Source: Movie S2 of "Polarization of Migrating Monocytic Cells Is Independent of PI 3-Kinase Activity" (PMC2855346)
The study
The authors use THP-1 cells, a human monocytic line, stably transfected with the α2A-adrenoceptor. They expose the cells to attractant released from a micropipette and study receptor location and signalling.

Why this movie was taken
It follows the receptor in living cells given its agonist UK 14'304 (300 nM in the pipette, according to the matching figure). Cells carry α2A-adrenoceptor-YFP/CFP and are labelled with DiD, a membrane dye. Labelled views: DiD (red, membrane marker), YFP (yellow, receptor), Phase (DIC image) and Ratio (false colour, DiD/YFP intensity; the colour scale is not given). The first frame is labelled DiD and the last Ratio, so the views probably play one after another, restarting the same sequence; this is inferred. Confocal, 63×, narrow pinhole, one frame every 4 s; the matching figure shows 0 s (just after pipette insertion) and 300 s. No clock or scale bar is visible in the frames seen.

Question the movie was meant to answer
How is the receptor distributed over the plasma membrane, relative to the membrane dye, before and during exposure to the attractant?

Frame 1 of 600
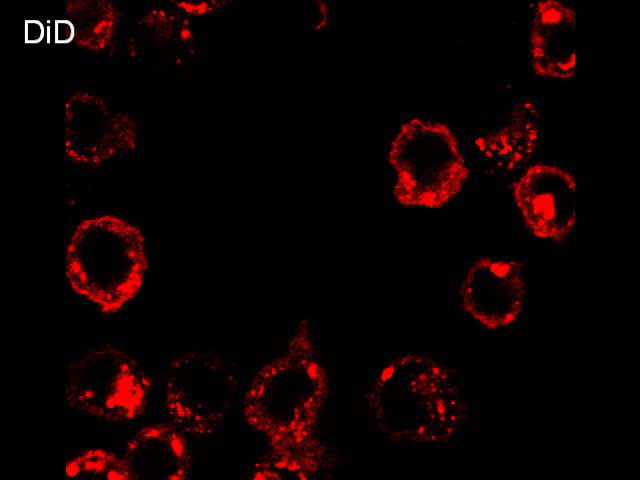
These THP-1 monocytic cells are mostly rounded, with no shared direction of polarity, as expected of cells not yet following a gradient, although a single frame cannot show whether they are moving. A few are asymmetric: one extends a tapering projection, and another bulges broadly to one side.

Each cell carries the α2A-adrenoceptor, a Gi-coupled receptor. In other chemotactic cells, agonist binding releases Gβγ, which acts through PI3K and Rac to drive actin assembly at the front. UK 14'304 leaking from a pipette should occupy more receptors on the near side. The experiment asks whether the receptors themselves also gather there or stay spread out while downstream signalling polarises.

DiD supplies the control. It inserts into lipid, so folds or ruffles raise its signal without any receptor enrichment, and comparing YFP with DiD corrects for that. Here DiD outlines the cell edges but also fills granular cytoplasm and large internal clusters, probably endosomes that have taken up labelled membrane; the unlabelled interiors are probably mainly nuclei. Labelling differs widely between cells, and the brightest clusters are not plasma membrane, so the comparison is most meaningful along the rim. Receptor position and the pipette are not visible in this view.

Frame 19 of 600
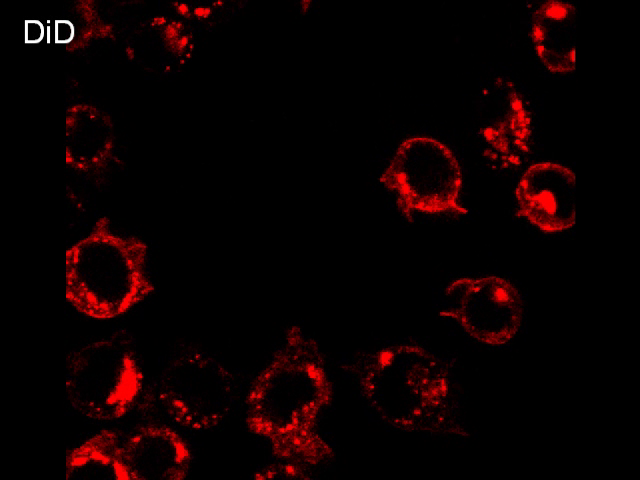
Several cells now build protrusions facing the cell-free centre of the field, the first hint of a shared direction. The small right-hand cell shows it best: a spike appears on its inner side, lengthens into a curved arm, and a second arm follows below. They could be separate projections or two edges of one cup-shaped ruffle cut by the thin optical section. The larger cell above loses its bumpy outline on the outer side, while points grow from its inner and lower edges; the left-hand cell also sprouts projections inward and upward.

Local actin assembly pushing out membrane probably drives this, consistent with Gi signalling to a central agonist source, though the pipette is unseen and spontaneous ruffling remains possible. Not every cell agrees: one loses its inward bulge, and another extends a thin process outward. Cell bodies show no consistent advance inward. DiD fills the new arms, confirming membrane there, not receptor enrichment.

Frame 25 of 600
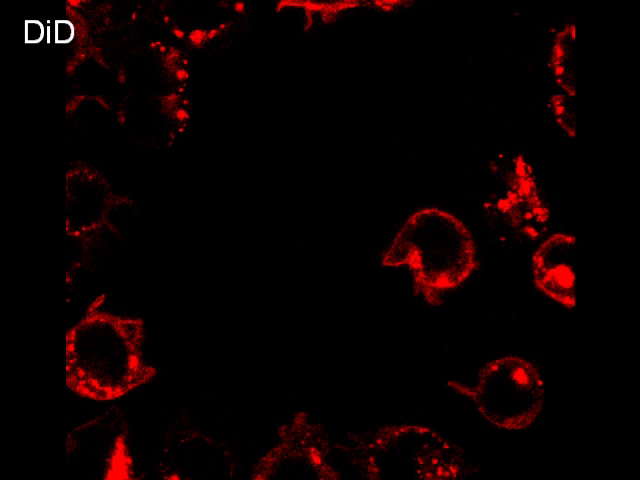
The cells are consolidating their protrusions toward the cell-free centre, keeping some and withdrawing others. The large right-hand cell shows it best: its outward spike shrinks to a stub while the point on its inner side grows into a broad wedge and the lower one into a ragged ruffle. Growth inward paired with loss outward is what front-rear polarisation would produce, probably through Rac-driven actin at the front and its suppression elsewhere, though neither is reported here.

The small cell below loses its upper arm early but keeps the lower one pointing inward. This makes two separate projections more likely than one cup, unless part of a cup left the optical section. On the left, one cell's upper spike narrows and its lower inner point lengthens, while a fainter cell sends out thin inward processes.

All the cells shift together, so this displacement is stage or field movement, not migration. Receptor distribution remains untested in the DiD view.

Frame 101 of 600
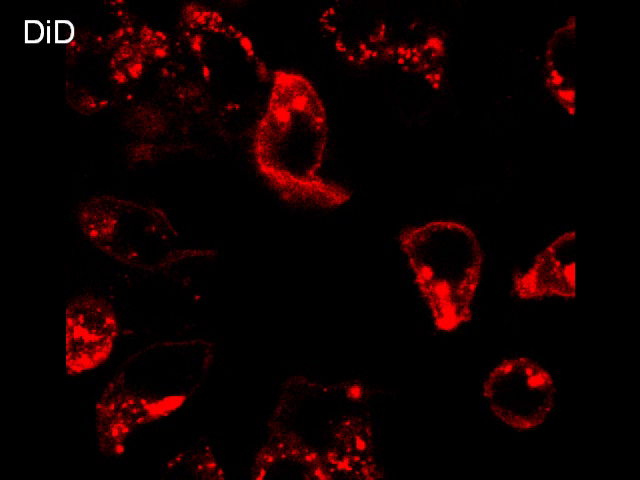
The cells now crawl inward from several sides, so protrusion has become migration. The upper cell travels fully into view, and cells on the left and below also advance, while the small round cell on the right stays nearly still, so field drift cannot explain it. Convergence from different directions strongly supports a central agonist source over random motility.

The upper cell remodels its front as it travels: broad ruffles give way to a narrow process, then a wide sheet, probably through repeated Rac-driven actin assembly. Its DiD-labelled clusters sit behind the presumed nucleus, as they do in the lower-left cell, a front-rear arrangement common in crawling leukocytes.

Responses vary. The large right-hand cell extends its inner arm, then swings it upward and shortens it to a ruffle; its lower protrusion fills with clusters and contracts, perhaps becoming a rear. The small cell's arm swings upward and fades from the thin section, then a DiD-labelled patch lies just off the cell on that side for about half a minute. The arm therefore probably rose out of the section rather than withdrew, so this cell may be protruding without translocating. Receptor distribution is still unseen.

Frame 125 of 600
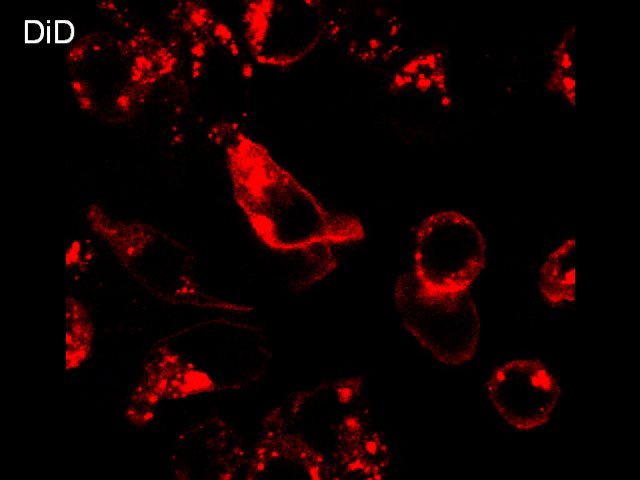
Convergence on the central source continues while the small round cell stays almost stationary, and the crawling cells elongate front to rear. The upper cell advances and swings its front: the broad sheet narrows to a knob and a fainter second lobe appears beside it. A thin thread trails from its rear and then disappears, probably a retraction fibre releasing as the tail lets go. Its DiD clusters spread forward along one flank of the nucleus, so they are less strictly rear-placed than I said. The lower-left cell keeps its clusters behind while its clear front pushes inward.

The large right-hand cell contracts its lower end, then over about 20 s spreads a smooth, cluster-free pouch nearly as large as its body. This is more probably a thin, actin-driven lamella than a bleb, because it begins at one corner and widens stepwise along the base instead of swelling as a sphere. It arises where I suggested a rear might form, making that unlikely. The pouch's faint DiD rim beside the bright base shows why receptor signal needs membrane correction.

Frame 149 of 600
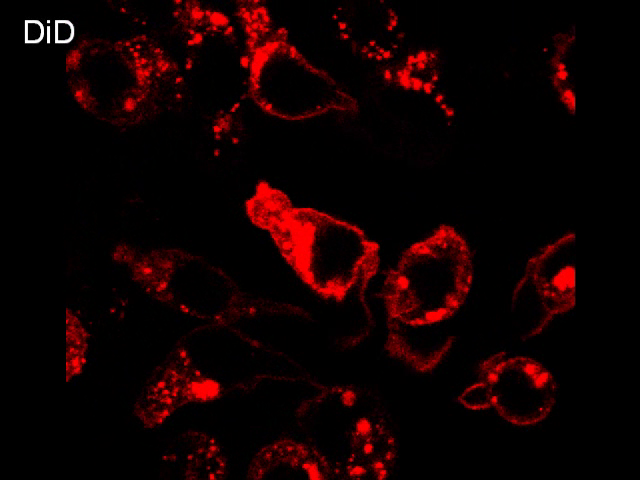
The cells keep converging and their front-rear polarity sharpens. The upper cell pinches its DiD-rich rear into a rounded knob behind a narrow waist, resembling a leukocyte uropod and probably shaped by actomyosin contraction. Its internal clusters gather behind the nucleus again. Its front splits into two prongs that fold back into a compact ruffle, then a thin curved process grows out, so this cell seems to retest its direction rather than hold one stable front.

The large right-hand cell grows a second lobe on its inner side while its pouch shrinks and becomes notched. Its body then shifts into that space and a new crescent-shaped sheet appears ahead, which fits a lamella being remodelled and then followed by the cell.

The small round cell, smooth-edged in this section since its early arm left the section, extends thin inward processes that end as a loop, probably a ruffle or cup in cross-section, although its body stays put. A cell at the top tapers and advances, and one at the right edge extends two inward arms. Receptor position remains unseen.

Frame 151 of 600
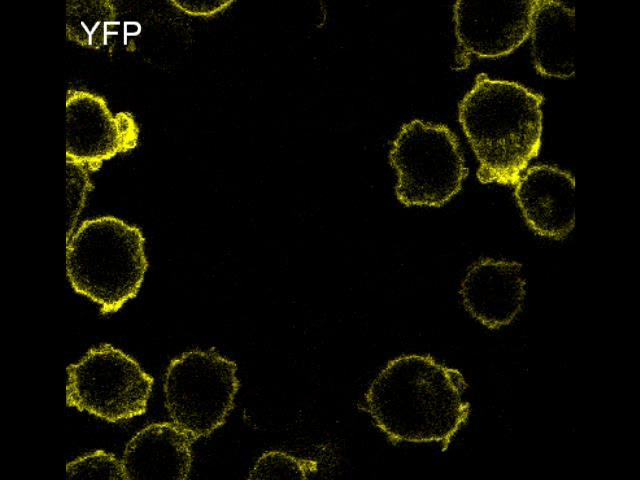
The α2A-adrenoceptor now becomes visible, and in most cells it sits all around the surface, with no shared bias toward the cell-free centre. The cells have not rounded up and retreated: the sequence has restarted at the receptor view, and the same cells lie where they lay in the first DiD frame.

YFP traces nearly continuous rims, with only faint, diffuse signal inside. The large clusters seen with DiD have no obvious receptor counterpart, so they probably hold dye taken up with membrane rather than much internalised receptor.

One cell is a natural control: the tapered cell, strongly labelled with DiD, has no receptor rim above background, so it probably expresses little or no receptor. Its projection toward the centre therefore need not depend on agonist. Rim brightness also differs among the other cells, probably reflecting unequal expression.

A few patches are brighter: a knob on the inner side of the upper-left cell, the lower edge of an upper-right cell near its neighbour, and a point beneath a left-hand cell. They face different ways and lie at bumps or ruffles, so folded membrane probably explains them better than receptor clustering, pending DiD correction.

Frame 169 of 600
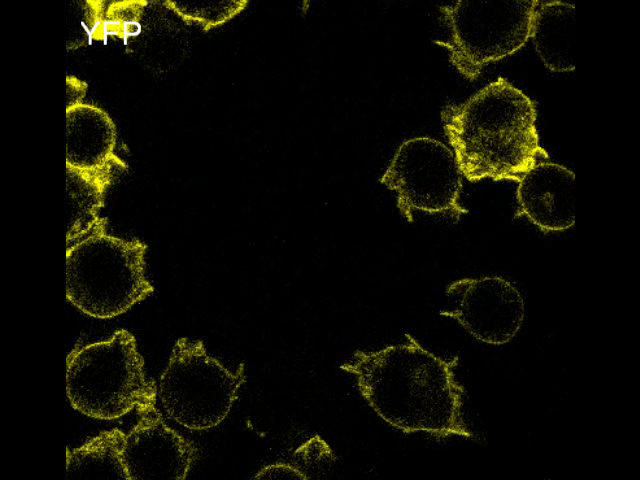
The cells begin to polarise toward the cell-free centre, and the α2A-adrenoceptor goes along with the membrane rather than concentrating at one pole. The left-hand cell loses its lower bump and smooths its outer side, then sprouts inner spikes that broaden into ruffles. The cell to the left of the bright right-hand cell does the same. In both, receptor lines the smooth rear as well as the front; the front looks broader and brighter probably because membrane is folded there, though DiD correction must decide.

The upper-left cell's bright knob disappears as the protrusion withdraws, supporting that reading. The small right-hand cell extends its upper arm, then its lower one, exactly as in the DiD view. Its arms carry receptor too.

The bright cell briefly shows a ruffled, receptor-covered face, probably because the thin section grazes its surface. No new internal receptor clusters appear, so large-scale internalisation is not evident so far.

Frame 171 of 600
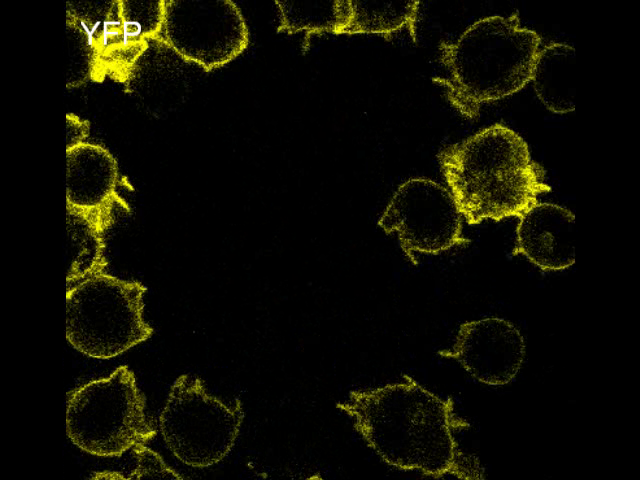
The cells exchange individual protrusions while the α2A-adrenoceptor still covers their whole surface. The small right-hand cell withdraws its upper arm but keeps the lower one, as in the DiD view. Its rim shows no receptor patch where the arm was, so receptor probably returns with the membrane. The left-hand cell near the edge strengthens a faint process into a second short spike beside its first. Both are bright with receptor, although two closely apposed membranes in a thin process would also brighten it.

Selection is not strictly inward: the large lower cell grows an outward spike and spreads its lower tip into a ragged ruffle. All the cells shift together again, so this is field movement.

The shift exposes cells in contact, where doubled membranes probably account for some of the bright receptor signal. One right-edge cell keeps a small internal receptor spot seen before, probably a perinuclear or endosomal pool rather than new internalisation.

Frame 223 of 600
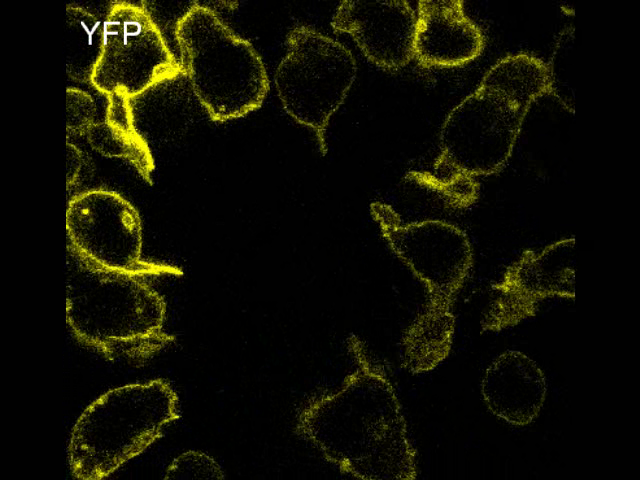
The left-hand cell engulfs fluid through a ruffle while crawling cells converge. Its two inner projections lengthen and curve together into a receptor-lined loop, which is then left as a ring inside the cell, detached from the rim in this section. That sequence resembles macropinocytosis: actin-driven lips close around medium and carry receptor inside with the membrane. The two "spikes" I described earlier were therefore probably the lips of one cup. A separate bright internal spot also appears and persists, so some receptor probably does internalise, although this need not be agonist-triggered endocytosis.

The α2A-adrenoceptor still lines both front and rear as cells polarise. The upper cell descends behind a thin leading process, yet receptor surrounds its whole body. The neighbour of the bright right-hand cell swings its inner arm upward and draws its lower end into a lobe behind a narrow waist; grainy receptor signal fills that lobe, from internal membrane or a grazed surface. The bright cell shows punctate signal, then shrinks from view, probably by leaving the focal plane.

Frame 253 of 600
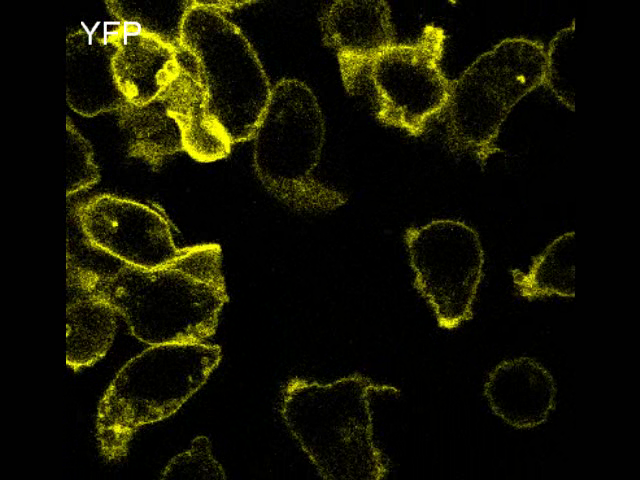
The receptor-lined ring in the left-hand cell shrinks to a spot and then vanishes from the section, supporting the macropinosome reading: such vesicles commonly lose fluid and recycle membrane, although drift out of focus would look similar. The separate internal spot persists, and another becomes prominent in the large upper-right cell, so some receptor does enter cells, without any obvious loss from the surface.

The bright upper-left cell probably switches fronts. Its thin process breaks into loops and clumps and fades while a rounded lobe grows beside it, lengthens inward and narrows at a waist, though crowding leaves the lobe's owner uncertain. The faint upper cell broadens its process into a sheet as it descends.

The central right-hand cell shortens its inner arm and contracts its lower lobe into a bright knob, probably concentrating folded membrane away from the source. The α2A-adrenoceptor still surrounds the cell bodies, and its local bright patches follow remodelling at fronts and rears alike, arguing against stable front enrichment.

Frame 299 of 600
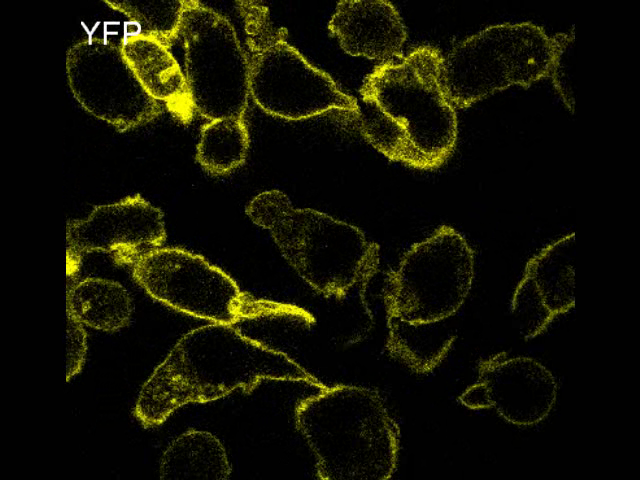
The left-hand cell keeps crawling inward while taking in more membrane. A receptor-lined ring forms at the base of its broad ruffle, sits just inside the cell, then is lost from the section; later another appears at the base of a long front spike. Repeated rings behind active protrusions strengthen the macropinocytosis reading, as opposed to uptake driven solely by agonist. The lower-left cell also carries receptor-lined vesicles in its rear while its front tapers forward until it meets a neighbour.

The α2A-adrenoceptor still rims whole cells. The faint upper cell migrates into the centre with receptor on its rounded rear knob as well as its leading edge. The central right-hand cell loses its lower knob, then spreads a lamella from that end and moves behind a crescent-shaped sheet, so I was wrong to treat the knob as a pole away from the source. The small round cell at last forms an inward, receptor-lined loop. Receptor thus arrives with new protrusions rather than visibly gathering beforehand, pending DiD correction.

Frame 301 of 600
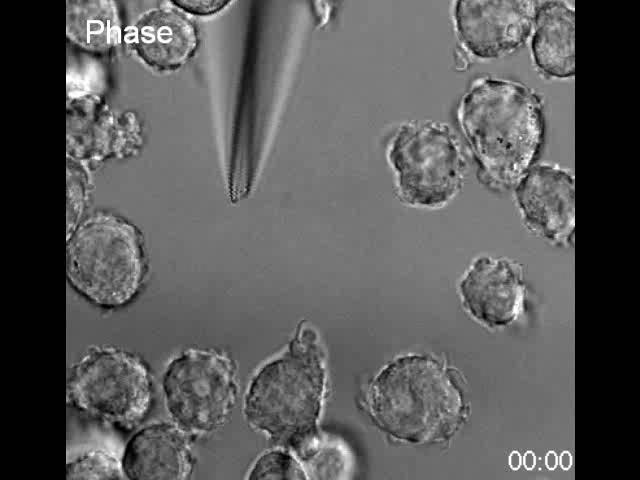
The cells are back at the start of the experiment, and the attractant source is now visible: a pipette tip lies in the cell-free space among them. The clock reads 00:00, so the rounded shapes mark a restart rather than a collapse of polarity. These are the same cells in the same positions as in the first DiD and YFP frames, so the pipette directly identifies the centre that they crawled toward.

Most cells have ruffles or small folds around much of their edge, suggesting active actin remodelling before any common front forms. The tapered cell below the tip is an exception: it has a looped projection toward the source side, probably a ruffle or cup. It is also the cell with no visible receptor rim, so at time zero this is probably pre-existing asymmetry rather than a response to agonist. The knobbly cell on the left is the one whose receptor-rich knob looked bright, consistent with heavily folded or blebbing membrane there.

DIC contrast reports cell relief, not receptor.

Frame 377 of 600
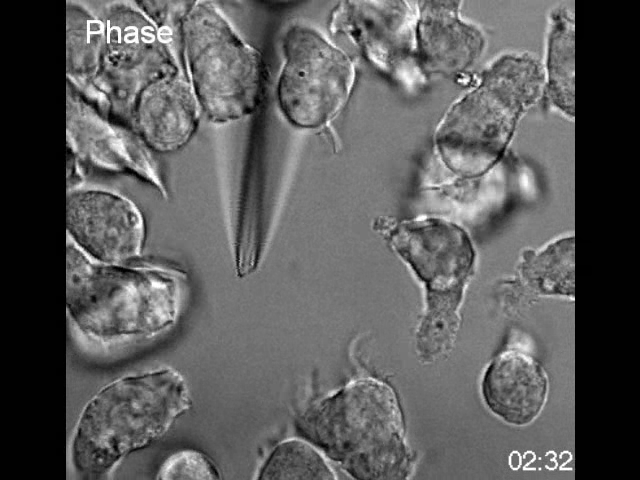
The attractant rapidly reorganises the cells' protrusive activity: within about 24 s many lose ruffles around their edges and keep spikes or ruffles facing the pipette, then several advance from different sides. The small right-hand cell becomes smooth except for its source-facing arms. Actin assembly is probably favoured near the source while protrusion elsewhere is suppressed. The tapered, apparently receptor-free cell offers a useful contrast: it keeps its looped projection without clear advance while neighbours sprout new spikes, until a neighbour partly covers it. Cells and pipette jump together at about 0:40–0:48, so that field shift leaves the source geometry unchanged.

Commitment is slower: the central right-hand cell extends a long arm inward, swings it up and shortens it to a ruffled knob, while a second, downward protrusion thickens behind a waist, repeating the fluorescence views.

DIC also reveals what the thin section missed. The small cell's arm lengthens and swings upward into a defocused knob instead of disappearing, and the granular cell blurs out of focus as its neighbour advances over it. The left-hand cell's spikes give way to a curved fold, then a small vesicle at its inner edge, consistent with macropinocytosis.

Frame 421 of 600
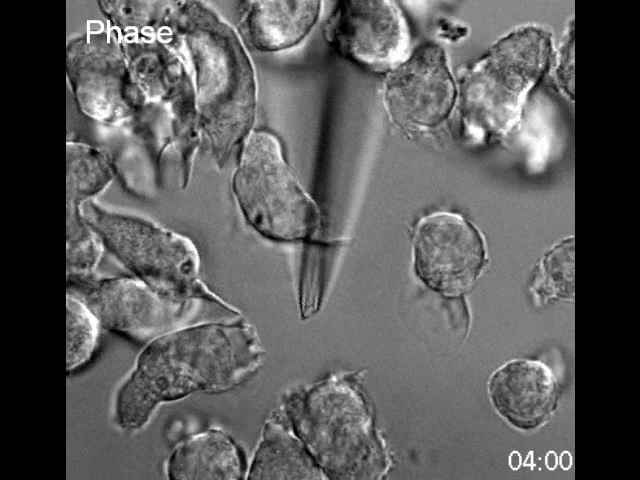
The cells keep chemotaxing while the source itself moves: from about 2:56 to 4:00 the pipette tip shifts about one cell width, rightward and downward relative to the almost stationary small round cell, so the gradient's direction changes for each cell. The upper cell broadens its thin process into a ruffled sheet, crosses beneath the shaft and bends its front toward the tip. By 04:00 it has a narrow-waisted, uropod-like rear, and a thin fold probably spans the shaft ahead of it. The lower-left cell likewise pairs a ruffled front with a drawn-out tail, probably combining actin assembly in front with myosin contraction behind.

The central right-hand cell first retracts its inner knob and its lower lobe, rounds up, then from about 3:44 spreads a thin, organelle-free sheet downward. DIC shows little relief there, confirming that the fluorescent pouch at this stage is a flat lamella. The tip is then about two cell widths away to the lower left, so the sheet points only partly toward it. The small round cell still holds its raised, out-of-focus protrusion, which shrinks. The bottom cell folds its upright ruffles into a long flap, then compacts it, sampling without much advance.

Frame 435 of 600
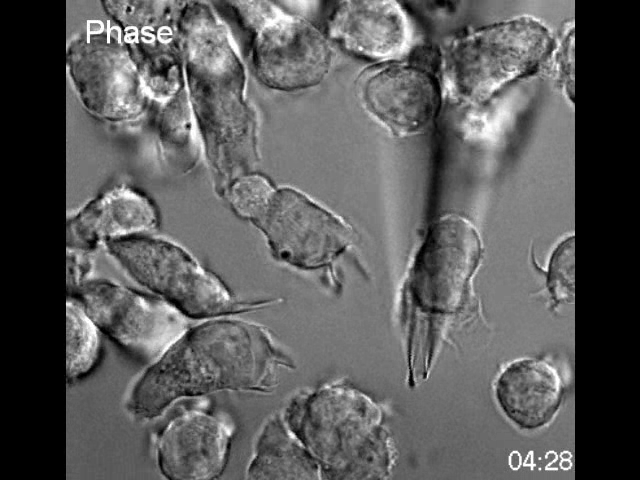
The cells redirect existing fronts as the pipette moves toward the right, rather than rounding up and starting again. The upper cell loses the fold beside the shaft, and within seconds its leading edge sprouts short prongs toward the new tip position. Its body then turns and advances behind them, trailing the rounded rear, while a long cell behind extends until it touches that rear. On the left, one cell's spike swings from pointing down to pointing across at the tip.

The central right-hand cell turns its thin sheet into movement: granules enter the sheet, the body follows, and fine spikes replace its edge. Actin probably advances the sheet first, with contraction then driving the body forward. The sheet predates the tip's arrival over this cell, but the tip was already to its lower left, so the source may have set part of the direction and the cell's own polarity the rest.

The lower-left cell shortens its tail as its front advances, and the right-edge cell raises a curved arm on its source side. By contrast, the cell beneath the upper shaft spreads a sheet sideways, possibly responding to passing agonist or contact. The small round cell barely moves.

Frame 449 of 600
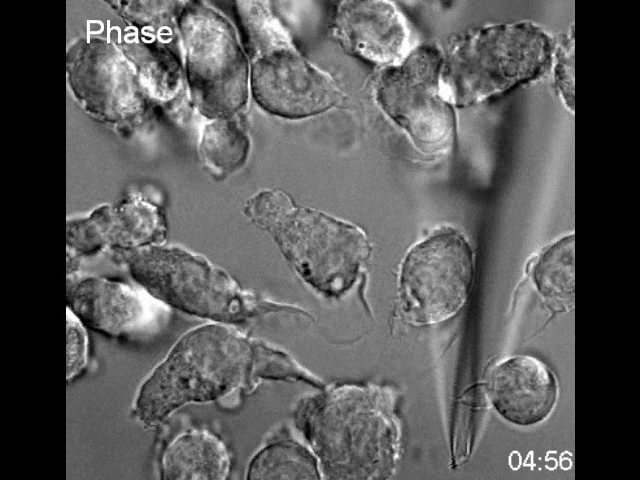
The small round cell switches sides: as the pipette tip draws alongside, its raised, out-of-focus protrusion on the far side disappears, and within about 10 s a thin process extends toward the shaft and closes into a loop, while its body stays put. It can sense and assemble actin on the near side, so what it lacks is translocation, perhaps from poor adhesion or insufficient agonist. This timing links the fluorescence loop to the moving source, although contact or flow from the pipette could contribute.

Other cells bend existing fronts toward the tip's new, lower position. The left-hand spindle cell lengthens and curves its spike downward, with a vesicle appearing at the base, probably another macropinosome. The upper cell condenses its prongs into one downward process, while a bright vesicle appears beside it. The lower-left cell merges its points into a tapered process reaching its neighbour.

The central right-hand cell loses much of its fringe and rounds up as the tip moves on. The long cell behind the upper cell withdraws after contact and contracts into a knob, perhaps through contact repulsion or myosin-driven retraction. The cell by the upper shaft folds its thin sheet into stacked ruffles.

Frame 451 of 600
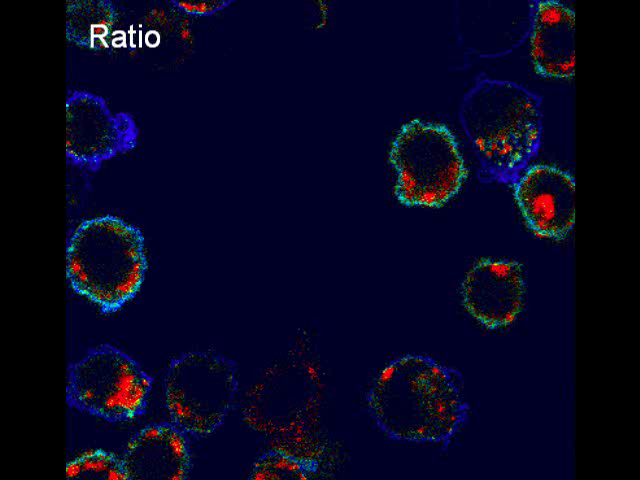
The cells are back near the start of the experiment, now with DiD compared with YFP, and the α2A-adrenoceptor shows no shared enrichment toward the source side. The large internal clusters, dye-rich and receptor-poor in the separate views, mark the high DiD/YFP end of the scale, so most rims lie toward the receptor-rich end. The tapered cell lies almost wholly at the dye-rich end, as its missing receptor rim predicts.

This tests the bright patches in the first YFP view. The upper-left cell's knob has nearly the same ratio as its own rim, as does the lower edge of the upper-right cell, so folded membrane explains both better than receptor clustering, although both sit near the bottom of the scale. The point beneath the left-hand cell looks slightly more receptor-rich, but that rim is patchy all round.

Ratios differ more between cells than around most single rims, probably reflecting unequal receptor expression and dye uptake. Dye clusters just beneath the membrane can also raise the local ratio by blur. The upper-right cell's granules vary in ratio, so some may carry receptor. This is only the baseline; polarising cells must still be checked.

